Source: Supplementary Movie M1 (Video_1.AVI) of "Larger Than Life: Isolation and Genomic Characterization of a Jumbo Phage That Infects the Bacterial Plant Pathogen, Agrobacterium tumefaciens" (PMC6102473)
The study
The authors isolated a bacteriophage with a very large genome (a "jumbo" phage), Atu_ph07, from creek water, using the plant pathogenic bacterium Agrobacterium tumefaciens strain C58 as host. They describe its particles, host range, genome and proteins, and consider it for biocontrol.

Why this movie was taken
It is part of the basic description of how the phage and host interact. C58 cells were mixed with Atu_ph07 at a multiplicity of infection of 10 (ten phage per cell), left 15 min at room temperature for attachment, then spotted on a 1% agarose pad containing LB. Single panel, differential interference contrast, 60x oil objective; no fluorescent marker, so grey levels show only cell shape and relief. Images were taken every 10 min; the file has 18 frames, probably one per time point, but this is not stated. No clock is printed. The black bar is a scale bar of unstated length.

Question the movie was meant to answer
What happens, if anything, to the individual bacterial cells over time after exposure to the phage, and when?

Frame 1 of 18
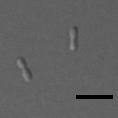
Two *Agrobacterium tumefaciens* cells sit on nutrient agarose, both intact and both apparently caught late in the division cycle. The cell at the left is deeply pinched near its middle, so its two halves are almost separate compartments. The other has a shallower waist, nearer one end, which would yield daughters of unequal length. From other work, this rod-shaped bacterium elongates by adding wall at the new pole rather than along its sides, then the FtsZ ring and its partners constrict the envelope and build the new poles, often giving unequal daughters.

The experiment asks whether Atu_ph07 interrupts that cycle. A tailed phage normally binds the surface, injects its DNA, turns the host's metabolism to making virions, and finally breaks the envelope to release them. At ten phage per cell, nearly every bacterium should be infected if adsorption is efficient, but single virions are too small to resolve here, so neither attachment nor injection can be confirmed.

For now both cells keep smooth outlines and strong relief, consistent with turgid, unlysed cells. The constrictions probably began before the phage could act, since only the 15 min attachment step preceded mounting. Whether they finish is the first thing to watch, followed by growth, swelling or lysis.

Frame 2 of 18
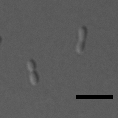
Both cells carry on with the cycle they had already begun, so about 10 min on the pad (if each frame is one time point) brings no visible sign of phage damage. The left pair stays joined, with its overall length unchanged. Its junction looks like a sharper notch, but it is no narrower relative to the two halves, and the pair has turned by more than 10 degrees, which alone changes DIC shading. Further constriction is therefore not established; the division wall may still be closing inside a neck too small for DIC, which also cannot show whether the cytoplasms are sealed apart.

The other cell looks roughly a tenth longer and now bends slightly at its still-shallow waist. It is probably still adding envelope, though a small change in tilt or focus could account for part of the gain.

If these cells are infected, the phage has not yet stopped envelope growth in the second cell. An early infection stage and failed infection would look alike here. The common displacement of both cells is mostly field drift, not motility.

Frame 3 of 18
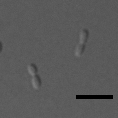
The second cell has now committed to cytokinesis: its shallow waist has become a clear notch on both sides, and the two halves sit slightly offset, as if hinged there. Total length barely changes, so envelope synthesis has probably shifted from polar elongation to building the division wall, as known for *A. tumefaciens*, where growth machinery moves to the FtsZ ring late in the cycle. The notch lies closer to the middle than I judged in the first note, so the daughters should be less unequal than predicted.

The left pair stays joined at its narrow junction with little gain in length. Its halves look slightly fuller, but that is within what focus could produce. Final separation requires enzymes to cut the shared wall, and DIC cannot show whether that has begun.

Constriction deepening about 20 min into imaging means that, if Atu_ph07 has infected this cell, it has not yet blocked division. Neither cell shows lysis.

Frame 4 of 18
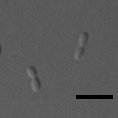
The second cell keeps building its division site: its notch is now a narrow neck, and the half nearer the left pair has become a rounder, fuller compartment with its own shoulder at the junction. This shoulder is probably a new pole being shaped as the FtsZ-guided machinery draws the envelope inward. Overall length is nearly unchanged, so the visible remodelling is still concentrated at the division site. The cell now resembles the left pair, which entered the movie further along.

The left pair itself barely changes and remains joined, so it has gone about 30 min without visible separation or clear elongation. That could be ordinary slow splitting of the shared wall, slow growth after transfer to the pad, or an early phage effect on growth. C58 typically takes hours to double, so this pause alone does not implicate Atu_ph07.

Both cells keep their relief and intact outlines, with no sign of lysis.

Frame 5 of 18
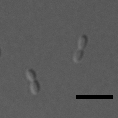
Neither cell takes a visible new step in this interval, about 40 min into imaging. Both pairs remain joined at their narrow necks, and the left pair's length is unchanged. The second cell's half nearer the left pair may be slightly broader and softer in relief, but a small focus change would look the same, so I would not call it swelling or loss of turgor yet.

The second cell's constriction, which deepened over the last two intervals, has now levelled off. The remaining work, sealing the cytoplasms and cutting the shared wall, probably happens within a neck too small for DIC to resolve. An infected cell whose biosynthesis had been redirected to Atu_ph07 could also stall here, and without an uninfected control the two cannot be separated. Both envelopes still look intact. Jumbo phages often need a long time to copy their large genomes and assemble virions, so the absence of lysis at this stage does not argue against infection.

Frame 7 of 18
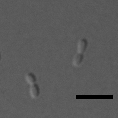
Division and elongation are now stalled in both cells, but the left pair has begun to broaden. About 60 min into imaging, if each frame is one time point, neither has separated its daughters or measurably lengthened since the last note. The left pair's two compartments are about 5% wider than 40 min earlier, a small gain that has crept up over several frames while the length stayed fixed.

That pattern is more informative than the delayed separation. Sealed daughters should return to polar growth, and even a cell doubling every two to three hours should lengthen noticeably in an hour. Polar elongation has therefore probably stopped or slowed greatly, while the side walls yield outward. Atu_ph07 disturbing envelope synthesis would explain this; a cool pad or slow recovery after transfer would explain the lack of elongation but less readily the widening, and there is no uninfected control here.

The second cell's lower-relief half does not clearly widen in this interval, so swelling there is still unsupported. Both envelopes look intact, and neither cell has lysed.

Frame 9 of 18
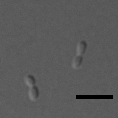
Neither bacterium has resumed division or elongation, yet the left pair keeps widening: about 80 min into imaging, if each frame is one time point, both pairs remain joined and their lengths are unchanged within measurement error, while the left pair's compartments are broader again, most consistently the half farther from the other cell. The second cell's half nearer the left pair has also begun to look fuller.

Widening without elongation fits a wall that is yielding to turgor, or new wall being placed along the sides, rather than the polar growth normal for this species. Defocus is a poor explanation, because the left pair's relief is getting stronger, not weaker, and its length has not increased. In *A. tumefaciens* without phage, depleting the main polar wall synthase PBP1a makes cells shorter and wider (PMC8546619), so disturbed polar wall synthesis is a plausible cause here. Nothing in the frames shows whether Atu_ph07 or pad conditions is responsible.

All four compartments keep their relief, so the envelopes still appear to hold their contents. Any phage replication inside has not yet led to visible lysis.

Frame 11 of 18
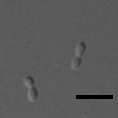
Both bacteria remain unable to divide or lengthen, while they continue to fill out. About 100 min into imaging, if each frame is one time point, each pair is still joined at its neck and neither has measurably lengthened. With the attachment step included, the cells have been exposed to phage for roughly two hours without visible lysis.

The left pair's halves have held or slightly extended the breadth they gained earlier, and each is now more than a tenth wider than at 20 min; the half nearer the other cell has a rounder outline. The second cell's halves are broadening too. Relief strengthens along with width, as expected for thicker cells, so focus loss does not explain it. The likeliest reading is that volume still increases slowly but goes sideways instead of into normal polar growth, perhaps because infection has disturbed envelope synthesis.

All compartments keep their relief, so no gross loss of cytoplasm has occurred. A productive Atu_ph07 infection could be in its replication or assembly phase. Failed infection with poor growth on the pad is still possible, though it would not obviously widen both cells.

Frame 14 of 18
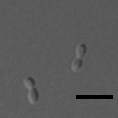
Both bacteria stay joined, broadened and unlysed about 130 min into imaging, if each frame is one time point, or nearly two and a half hours after meeting the phage. The left pair's compartments have widened a little further, to about 15% more than at 20 min, and the pair has also lengthened by some 4 to 5% in the last 20 min, its longer compartment looking more drawn out and tapered toward the neck. Gain in both directions points to a modest rise in volume, from slow envelope growth or from a wall stretching under turgor.

The second cell's halves are rounder and broader as well, without a gain in length, and the interior of the half nearer the left pair looks more uneven. Redistribution of DNA and cytoplasm during Atu_ph07 replication could do this, but DIC cannot identify such contents and the contrast is near the noise.

Every compartment keeps its relief, so the envelopes probably remain intact. If infection is productive, its lytic step has not yet come; blocked division with widening is suggestive but cannot prove infection.

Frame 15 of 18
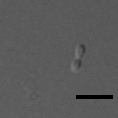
The left pair has lysed: both compartments lost their relief within one interval, about 140 min into imaging if each frame is one time point, or roughly 155 min after mixing with phage. Only a faint residue marks where they lay, clearest as a ring-like trace at the half farther from the other cell, probably envelope remnants and spilled contents. The residue, and the neighbour staying in place, argue against simple detachment.

The abrupt loss followed a long, gradual widening, with no sudden ballooning seen at this frame spacing, which fits phage-timed lysis. In other tailed phages, holins typically permeabilise the inner membrane, endolysin cuts the peptidoglycan, and turgor bursts the weakened envelope. Atu_ph07 probably does something similar; an endolysin is annotated in its close relative AP-J-162 (PMC11242549). The long stop in elongation now looks more like infection than a poor pad.

Both halves going together suggests that their cytoplasms may still have been connected, although two synchronously infected daughters could also lyse within 10 min of each other.

The second cell remains joined and intact, perhaps because its infection began later or is progressing more slowly.

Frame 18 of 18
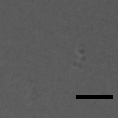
The second cell has now lysed as well. It kept its full relief and narrow neck until about 160 min, then both halves collapsed within the next interval, about 175 to 185 min after mixing if each frame is one time point. A few low-contrast clumps remain in place, probably envelope fragments or condensed contents, while the left pair's older residue persists as a faint trace with little further change.

The roughly 30 min lag is much shorter than the time either cell took to lyse, so progeny from the first burst probably did not cause the second. More likely both were infected near the start and differed in the pace of infection or in lysis timing. The long delay also argues against immediate envelope damage from many adsorbing phages.

Again both halves went together, after a slow widening of both compartments but no sudden swelling, consistent with a still-shared cytoplasm and abrupt, holin-endolysin-type lysis. The movie supports productive killing by Atu_ph07 after arrested division, but shows no released virions and no uninfected control.

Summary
Two *Agrobacterium tumefaciens* cells entered the movie already dividing, stopped short of separating, slowly widened, and then lysed. Times assume one frame per 10 min; add about 15 min for attachment.

Between 0 and 30 min the second cell lengthened by at least a tenth and its waist narrowed to a neck, so its envelope synthesis and division machinery still worked; the left pair was already deeply constricted and changed little. From about 40 to 110 min neither cell separated its daughters or clearly elongated. Over the same period all four compartments gradually broadened, by roughly 15 to 20% before lysis, while their relief became stronger. The left pair also lengthened by some 4 to 5% in its last 20 min.

The left pair lost its relief by about 140 min, and the second cell between 160 and 170 min, leaving faint remains. Atu_ph07 probably redirected the hosts' biosynthesis to making virions, then opened the envelope, as holins and endolysins do in other phages. Adsorption, replication and virion release were not visible.

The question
After exposure to phage, both cells finally lysed: the left pair between about 145 and 155 min after mixing (intact in frame 14, gone in frame 15), the second cell between about 175 and 185 min (intact in frame 17, collapsed in frame 18). Frames 1 to 4 show division progressing in the second cell, and the later frames show intact, joined cells that widen but hardly elongate.

The movie answers what happens, and roughly when, clearly for these two cells, but only partly for the population; the edge of what is probably a third cell drifts out of the field and cannot be scored. The 10 min interval limits timing, and the frame spacing is assumed. For comparison, the related jumbo phage AP-J-162 has a reported latent period of 70 min on *Sinorhizobium* at 28 °C (PMC11242549), but host and conditions differ. Without an uninfected control, the movie supports phage-caused lysis but cannot prove it, nor show that phage caused the preceding arrest.

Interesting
1. Both halves of each constricted cell lysed within one interval. The cytoplasms may have remained connected, so that phage products were shared, or sealed daughters may have been infected in step. Confidence in the paired loss is high; in the shared cytoplasm, low. Photobleaching a cytoplasmic fluorescent protein in one half would test connection.

2. The compartments widened steadily with little elongation. Infection may disturb polar growth or wall synthesis, letting turgor broaden the wall; in uninfected *A. tumefaciens*, depleting the polar wall synthase PBP1a also gives shorter, wider cells (PMC8546619). Confidence in the widening is high, because defocus would have weakened the relief, which instead grew; in the cause, low. Fluorescent D-amino acid labelling of new wall, with uninfected cells on the same pad, would test it.

3. Division stalled at a narrow neck, and the cells then lysed roughly 30 min apart. Phage T5 carries a protein that blocks FtsZ-ring formation (PMC10714956), so a phage inhibitor is one possibility for the stall, but nothing here identifies one. The lag could reflect differences in infection start, phage dose or host cycle stage. Confidence in the lag is good, in its cause low. Labelled phage, an FtsZ reporter and faster imaging of many cells would help.

